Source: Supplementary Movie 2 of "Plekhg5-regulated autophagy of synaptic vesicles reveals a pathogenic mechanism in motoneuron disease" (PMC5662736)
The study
The authors made gene-trap mice lacking Plekhg5, a pleckstrin homology domain protein of the guanine exchange factor family linked to human motoneuron disease, and study autophagy in motoneurons from these mice and from wild-type controls.

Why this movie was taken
It is the Plekhg5-deficient half of a pair; Supplementary Movie 1 is wild-type. Motoneurons from mouse embryos were transduced with lentivirus expressing RFP-GFP-LC3 and cultured for seven days. LC3 marks autophagosomes; GFP is quenched once they fuse with lysosomes. The GFP-LC3 signal along axons was followed for 20 min. Single panel, 17 frames, greyscale, signal apparently shown dark on a light background. No clock, scale bar or labels are visible in the frames seen; the frame interval is not given, so it is unsure whether the 17 frames span the full 20 min. The direction of the cell body is not marked. A black band at the top of the last frame contains no image; it may come from drift correction (unsure).

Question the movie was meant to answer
Do GFP-LC3 structures move along the axon in Plekhg5-deficient motoneurons, and if so how many, and in which direction?

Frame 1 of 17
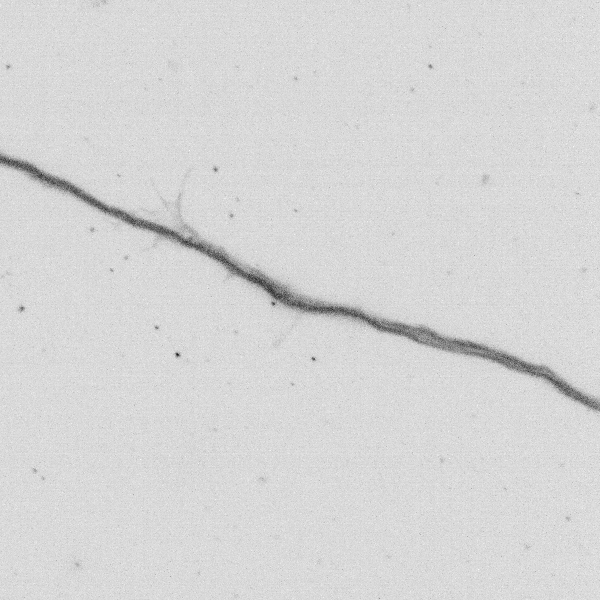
A mouse motoneuron's axon, lacking Plekhg5 and cultured for seven days, crosses the field carrying RFP-GFP-LC3. LC3 exists as a soluble cytosolic form and as a lipid-linked form on autophagosome membranes, so the reporter can give both a diffuse axonal signal and discrete puncta. In other neurons, autophagosomes form largely in the distal axon, enclose worn proteins and organelles, and are carried by dynein along microtubules toward the cell body, fusing with late endosomes and lysosomes on the way. Acidification then quenches GFP, so GFP-LC3 puncta report mainly autophagosomes that have not yet acidified. Guanine exchange factors switch on small GTPases, which direct membrane traffic; the experiment asks whether losing this one changes the supply or movement of these organelles.

Here the axon is continuous, without the beading or breaks of degeneration, and GFP-LC3 fills it fairly evenly, as expected of a mostly soluble pool. No discrete punctum stands out clearly within the shaft, though dim ones could be hidden by the cytosolic signal. Faint, thin side processes, probably filopodia or small branches, leave the shaft, and one stretch separates into parallel strands, perhaps bundled neurites. The specks lying off the axon cannot be counted as axonal autophagosomes. One frame cannot show transport or its direction.

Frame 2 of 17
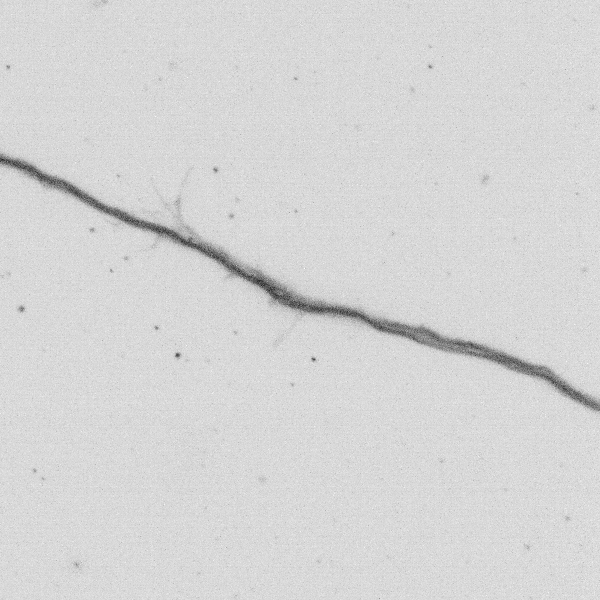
The axon shows no clear GFP-LC3 cargo moving along the shaft over this interval; what changes is its margin. At the bend in mid-axon, the compact speck touching the lower margin loses more than half its signal, leaving a small, faint bulge of the margin in its place. Specks lying on the substrate elsewhere keep their signal, so a general loss of focus is unlikely. An overlying membrane is also a poor explanation, because its own fluorescence would add to the speck's. The speck may therefore be part of the cell: perhaps the tip of a short, actin-driven side protrusion that tilted out of focus, or a small GFP-LC3 body that moved or lost fluorescence. Debris floating away is also possible. Because it lay at the edge rather than in the shaft, its loss is not evidence of axonal transport.

The forked side process also changes, with a faint thickening partway along it, as local cytoplasm or membrane ruffling could produce. Within the shaft, the signal stays continuous and no punctum changes place between the two positions. With one unknown interval, that does not yet show that transport has stopped: dim autophagosomes could be hidden by the soluble pool.

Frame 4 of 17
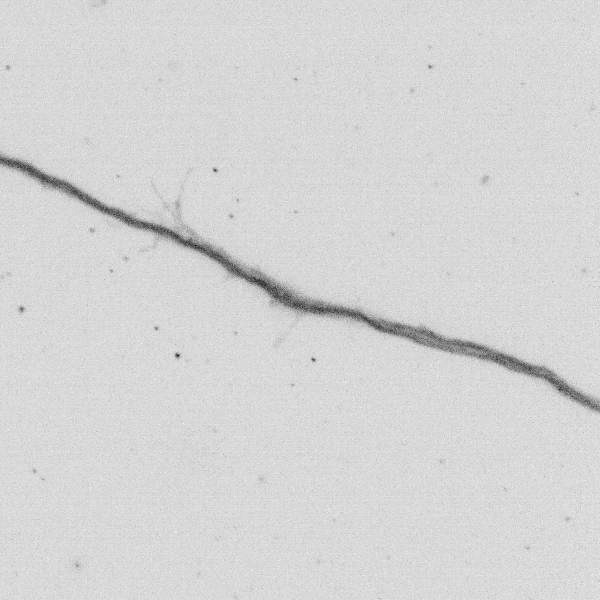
The axon still carries no bright GFP-LC3 organelle travelling along its shaft, but a faint candidate now appears. Just past the bend, toward the parallel strands, a compact dense patch shifts by roughly half an axon's width in the direction of the strands, and is sharpest midway through the interval. It is at most about a third denser than the shaft around it, so it could be a dim autophagosome seen through the soluble reporter, a small swelling, or the edge of one neurite sliding within a bundle; it needs to keep moving to count as transport. In cultured cortical neurons most LC3 puncta are stationary, and those moving toward the cell body average about 0.2 micrometres per second [PMC11455771], so slow or halted organelles are not abnormal in themselves.

One small, dense spot now lies at the shaft's lower edge, near the end beyond the parallel strands. It may be an autophagosome, but it is hardly denser than the shaft's own grain and also needs to reappear.

The fine side processes hold their positions, and the small bulge at the bend persists without growing, which fits a local membrane protrusion better than accumulating cargo.

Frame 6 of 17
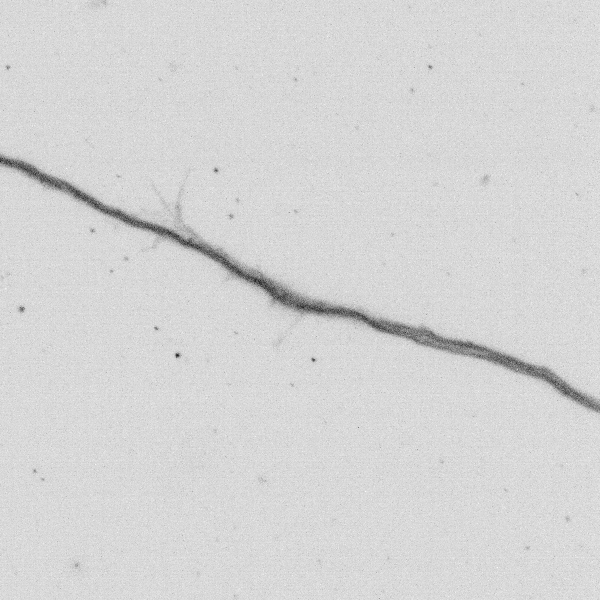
The faint dense patch just past the bend keeps creeping along the axon toward the parallel strands, by roughly another half axon width over these two intervals, while denser features on either side of it stay where they were. Its continued drift relative to them argues against the whole axon shifting. It could be a dim GFP-LC3 organelle moving very slowly, but a swelling or strand edge sliding within a bundle would look similar, and no bright organelle moves anywhere.

The dense spot at the shaft's lower edge beyond the parallel strands is no longer distinct in the next frame. A slightly weaker patch then lies a little further out, but the surrounding shaft is grainy enough that the two cannot be matched, so it remains an unproven candidate rather than cargo seen leaving.

The soluble reporter still fills the axon without gaps or large swellings. A blocked transport track often lets organelles pile up into swellings, so their absence fits sparse autophagosome supply somewhat better than a local jam, though dim stalled organelles could still be hidden. The forked process and the bulge at the bend essentially hold their positions.

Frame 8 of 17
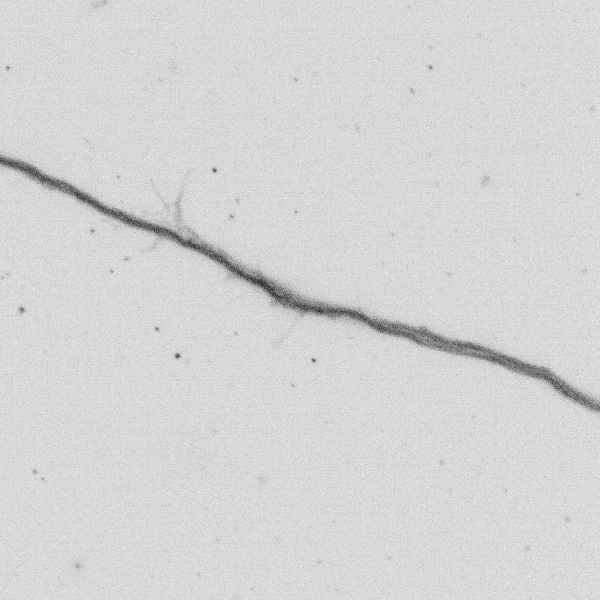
The faint dense patch past the bend all but stops over these two intervals, and no bright GFP-LC3 organelle passes it. It lies about one axon width further toward the parallel strands than when it first became traceable, and a second dense patch now shows just ahead of it. Autophagosomes move in runs and pauses even in healthy neurons, so a pause fits an organelle, but it also fits neurites in a bundle catching against each other. The lack of any bright traveller increasingly suggests that few strongly labelled, unacidified autophagosomes pass through this stretch.

A small knob on the upper margin of the parallel strands stays in place throughout. It is no denser than the neighbouring shaft, so soluble reporter filling a membrane bulge or short protrusion explains it better than a stalled autophagosome, though a dim one there cannot be excluded.

The forked side process adjusts subtly, its two fine arms now meeting at a clearer junction above the shaft. Probably its actin and membrane are still being remodelled, which, with the unbroken shaft, argues against a dying axon as the reason for the missing traffic.

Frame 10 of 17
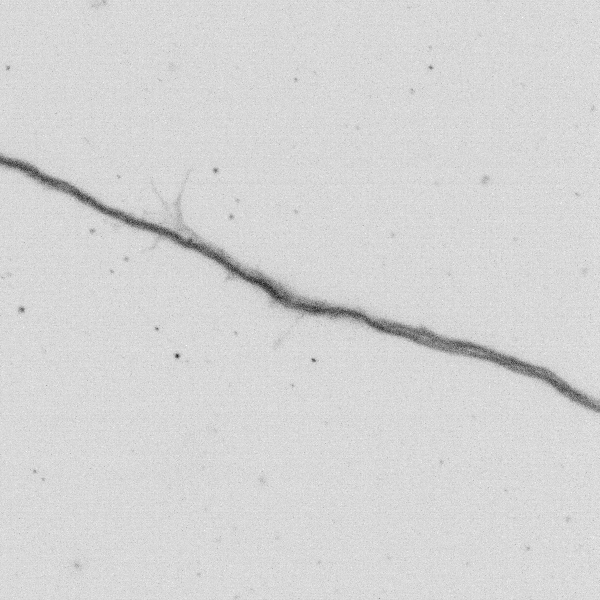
The Plekhg5-deficient axon still shows no bright GFP-LC3 organelle on the move, only slow creeping of faint patches. The patch past the bend now appears further toward the parallel strands and nearer the lower margin, though it may have merged with the second patch that lay just ahead. Beyond the forked process, away from the bend, a weaker fullness of the lower margin has also crept the same way since the early frames. Two faint features drifting in one direction at a similar slow rate could be dim organelles, or small bulges in neurites sliding along each other; the margin bulging with them makes the second explanation serious.

The soluble reporter still fills the axon strongly, so a shortage of LC3 reporter is unlikely to explain the missing bright puncta. Too little LC3 being built into autophagosome membranes, or too few autophagosomes reaching this stretch, would fit better, but GFP alone cannot exclude organelles that have already acidified.

The knob on the parallel strands is in place and no denser than the shaft. The junction between the forked arms looks less distinct again, so focus or noise may explain part of its earlier change. The axon remains continuous, without large swellings.

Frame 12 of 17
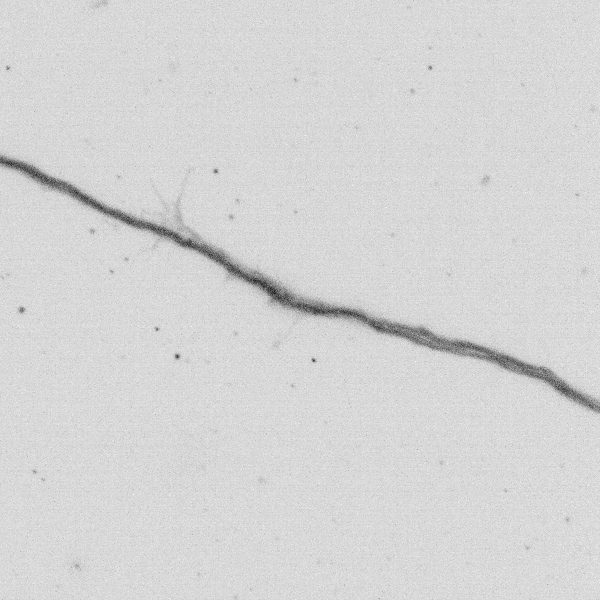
The dense patch past the bend halts at the shaft's lower margin and becomes more distinct, while the parallel strands begin to part. The patch holds its place over both intervals and is clearly denser than the shaft beside it, as a paused GFP-LC3 organelle would be, though a local swelling or overlap of two neurites would also raise the soluble signal there. No bright organelle travels along the axon in either direction.

The parallel strands show a slightly deeper pale line between them, so the bundle is probably loosening. The low hump where they rejoin, which has been there from the start, stands slightly prouder; it is no denser than the strand itself, so it is more likely a kink in a neurite than cargo arriving. The persistent knob looks continuous with the upper strand, so it too may be a kink rather than a membrane bulge.

At the bend, the lower margin is again slightly fuller, without a discrete punctum. The evidence still favours few bright, unacidified autophagosomes here, but does not tell reduced formation from GFP quenching.

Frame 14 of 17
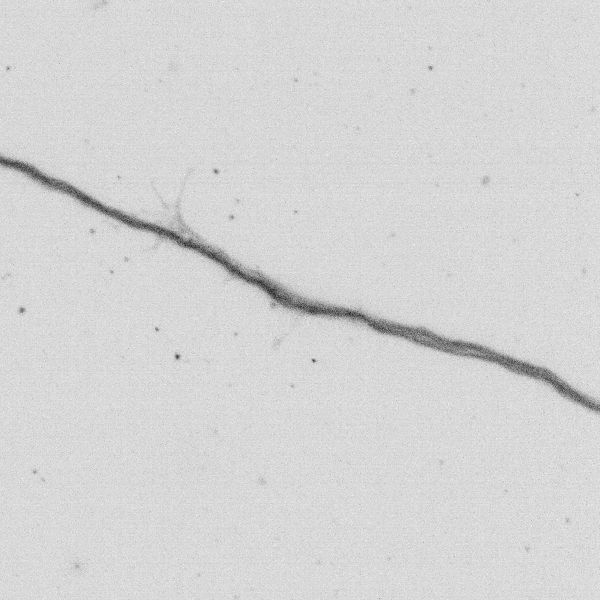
The dense patch past the bend stays distinct and then edges back a short way toward the bend, so its earlier creep toward the strands was not a sustained run. Back-and-forth motion occurs in organelles held between opposing motors, but slack neurites sliding in a bundle would also do it. No bright GFP-LC3 organelle moves along the axon.

The parallel strands stay parted, and the pale line between them is at least as clear as before. The hump where they rejoin lies slightly lower, within the range it has shown all along, and sends no dense spot onward.

At the bend, a small spot regains signal just outside the lower margin, in the same place as the speck that touched the axon at the start. Its return to one position favours something anchored there, such as the tip of a short side protrusion, or a small GFP-LC3 body, moving in and out of focus; a particle that floated away would not be expected to come back. The shaft stays unbroken and its margins active, so a dying axon is an unlikely reason for the missing traffic.

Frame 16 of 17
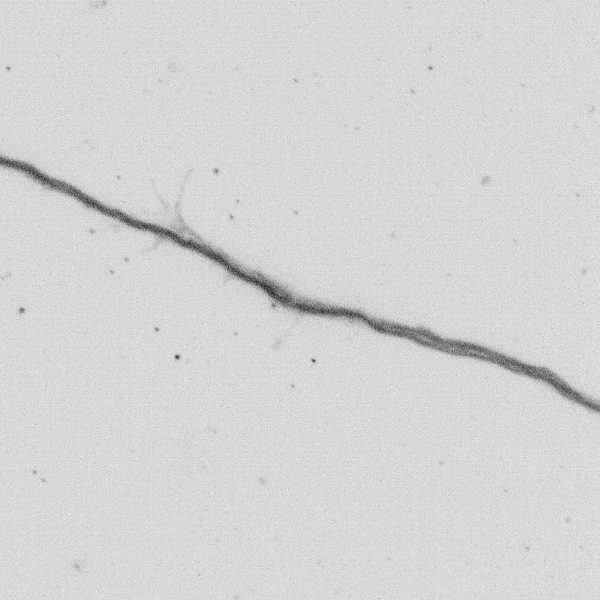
The faint patch past the bend drifts back toward the bend by about half an axon width and becomes hard to tell from the surrounding soluble reporter. It has now reversed without leaving this short stretch, which weakens the case that it is cargo on a directed, dynein-driven run toward the cell body. No bright GFP-LC3 organelle moves in either direction.

The small spot outside the bend fades and then returns, stronger and in the same place. This strengthens the reading of a structure anchored there whose signal comes and goes, rather than an autophagosome travelling in the shaft; other specks on the substrate stay steady, so the change is local to this spot.

The knob on the parallel strands stays where it was, the strands remain slightly parted, and the fine side processes persist. The soluble reporter remains strong and the shaft unbroken, so bleaching or axon loss does not readily explain the missing bright puncta. Few unacidified autophagosomes in this stretch remains the likelier reading, though without the RFP signal these frames cannot separate reduced formation from early acidification.

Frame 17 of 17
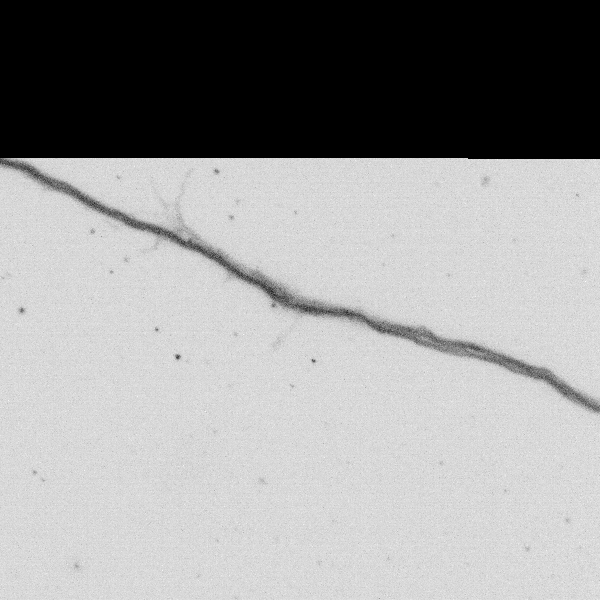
The Plekhg5-deficient axon ends the series with no bright GFP-LC3 organelle having travelled along it. The missing image strip lies above the axon and hides essentially none of the shaft, so it does not explain the lack of traffic. The faint patch past the bend does not advance further, and the spot beside the bend stays put. The parallel strands remain parted and the knob stands slightly prouder without moving along, both of which fit neurites shifting within a bundle.

Taken together, the intact, reporter-filled axon favours few bright, unacidified autophagosomes in this stretch over a jam of stalled ones. The one faint patch that could be followed crept a little over two axon widths at most and then partly returned, so it gives no reliable direction of transport. Other work shows that Plekhg5 regulates autophagy of synaptic vesicles by activating the GTPase Rab26 [PMC11452647], so its loss could reduce the supply of autophagosomes to the axon. Early acidification is a real alternative: vesicle clusters in Plekhg5-deficient spinal cord kept RFP-LC3 but had largely lost GFP [PMC11452647]. Masking of dim organelles and fast cargo crossing between frames also remain possible.

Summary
In neurons generally, autophagosomes form largely in the distal axon, enclose worn proteins and organelles, and are carried by dynein toward the cell body, acidifying on the way. GFP-LC3 marks their membranes until acid quenches it, while unlipidated reporter fills the cytosol. In this Plekhg5-deficient motoneuron, soluble GFP-LC3 filled a continuous axon without large swellings from frame 1 to 17, with no loss of signal, and no bright organelle travelled along it. One faint, compact patch just past the bend crept toward the parallel strands by about 1.5 axon widths from frame 2 to 9. A patch slightly further on, perhaps the same one, sat at the margin in frames 10–13 and drifted back by frame 16. A weaker fullness beyond the forked process crept the same way. These may be dim organelles or bulges of sliding neurites. A dense spot at the shaft's edge in frame 4 was not distinct in frame 5 and could not be matched with confidence afterwards. Beside the bend, a spot faded after frame 1 and returned in place in frames 13–14 and 16–17. The bundled strands parted slightly from about frame 12 and stayed parted. Frame intervals are unknown, so times are frame numbers only.

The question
I count no bright mobile GFP-LC3 structures and one faint, slow candidate, with a second, weaker one. Both crept toward the strand end, and the main one partly reversed, so no direction of transport can be assigned, especially as the cell body is not marked. The movie answers the question partly. In the companion wild-type movie, several dense puncta stand out, some stationary or slow, and at least one travels about twelve axon widths in 25 frames. Artificial moving spots fainter than that punctum were still recovered when added to this axon, so masking is unlikely to hide steadily moving puncta that bright, if the two movies are displayed alike. Dimmer organelles could be masked, acidified ones lose GFP, and fast ones could cross between frames. This series is also much shorter (17 frames against 59), so raw counts are not comparable. One axon of each genotype, without the RFP channel, cannot attribute the difference to Plekhg5 loss or separate reduced formation from early acidification. Other work links Plekhg5, through Rab26, to autophagy of synaptic vesicles [PMC11452647].

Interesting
1. The axon keeps strong diffuse GFP-LC3 without bright puncta (frames 1–17). LC3 may rarely be built into autophagosomes, but early acidification or overexpression could also contribute. Confidence is moderate for the pattern, low for the cause. Tests: RFP imaging, a lipidation-deficient LC3 mutant, LC3-II blots with and without bafilomycin, and Plekhg5 rescue.

2. A faint patch past the bend creeps toward the strands (frames 2–9); a patch there then pauses (10–13) and drifts back (14–16). It may be a dim LC3 organelle held between opposing motors, or a bulge in a neurite sliding within a bundle, since the margin bulges with it. Confidence is high that something moves, moderate that it is one object throughout, low for its identity. Tests: RFP-LC3 with a second organelle marker, sparse membrane labelling and faster imaging.

3. A spot beside the bend is strong in frame 1, faint in most of frames 2–12 and 15, and visible again at the same place in frames 13–14 and 16–17. Its own signal changes while other specks stay steady, and an overlying fluorescent membrane could not dim it. It may be the tip of a short protrusion moving through focus, or a small LC3 body. Confidence is high that it is anchored, low for its identity. Tests: z-stacks with a membrane dye, and correlative electron microscopy.

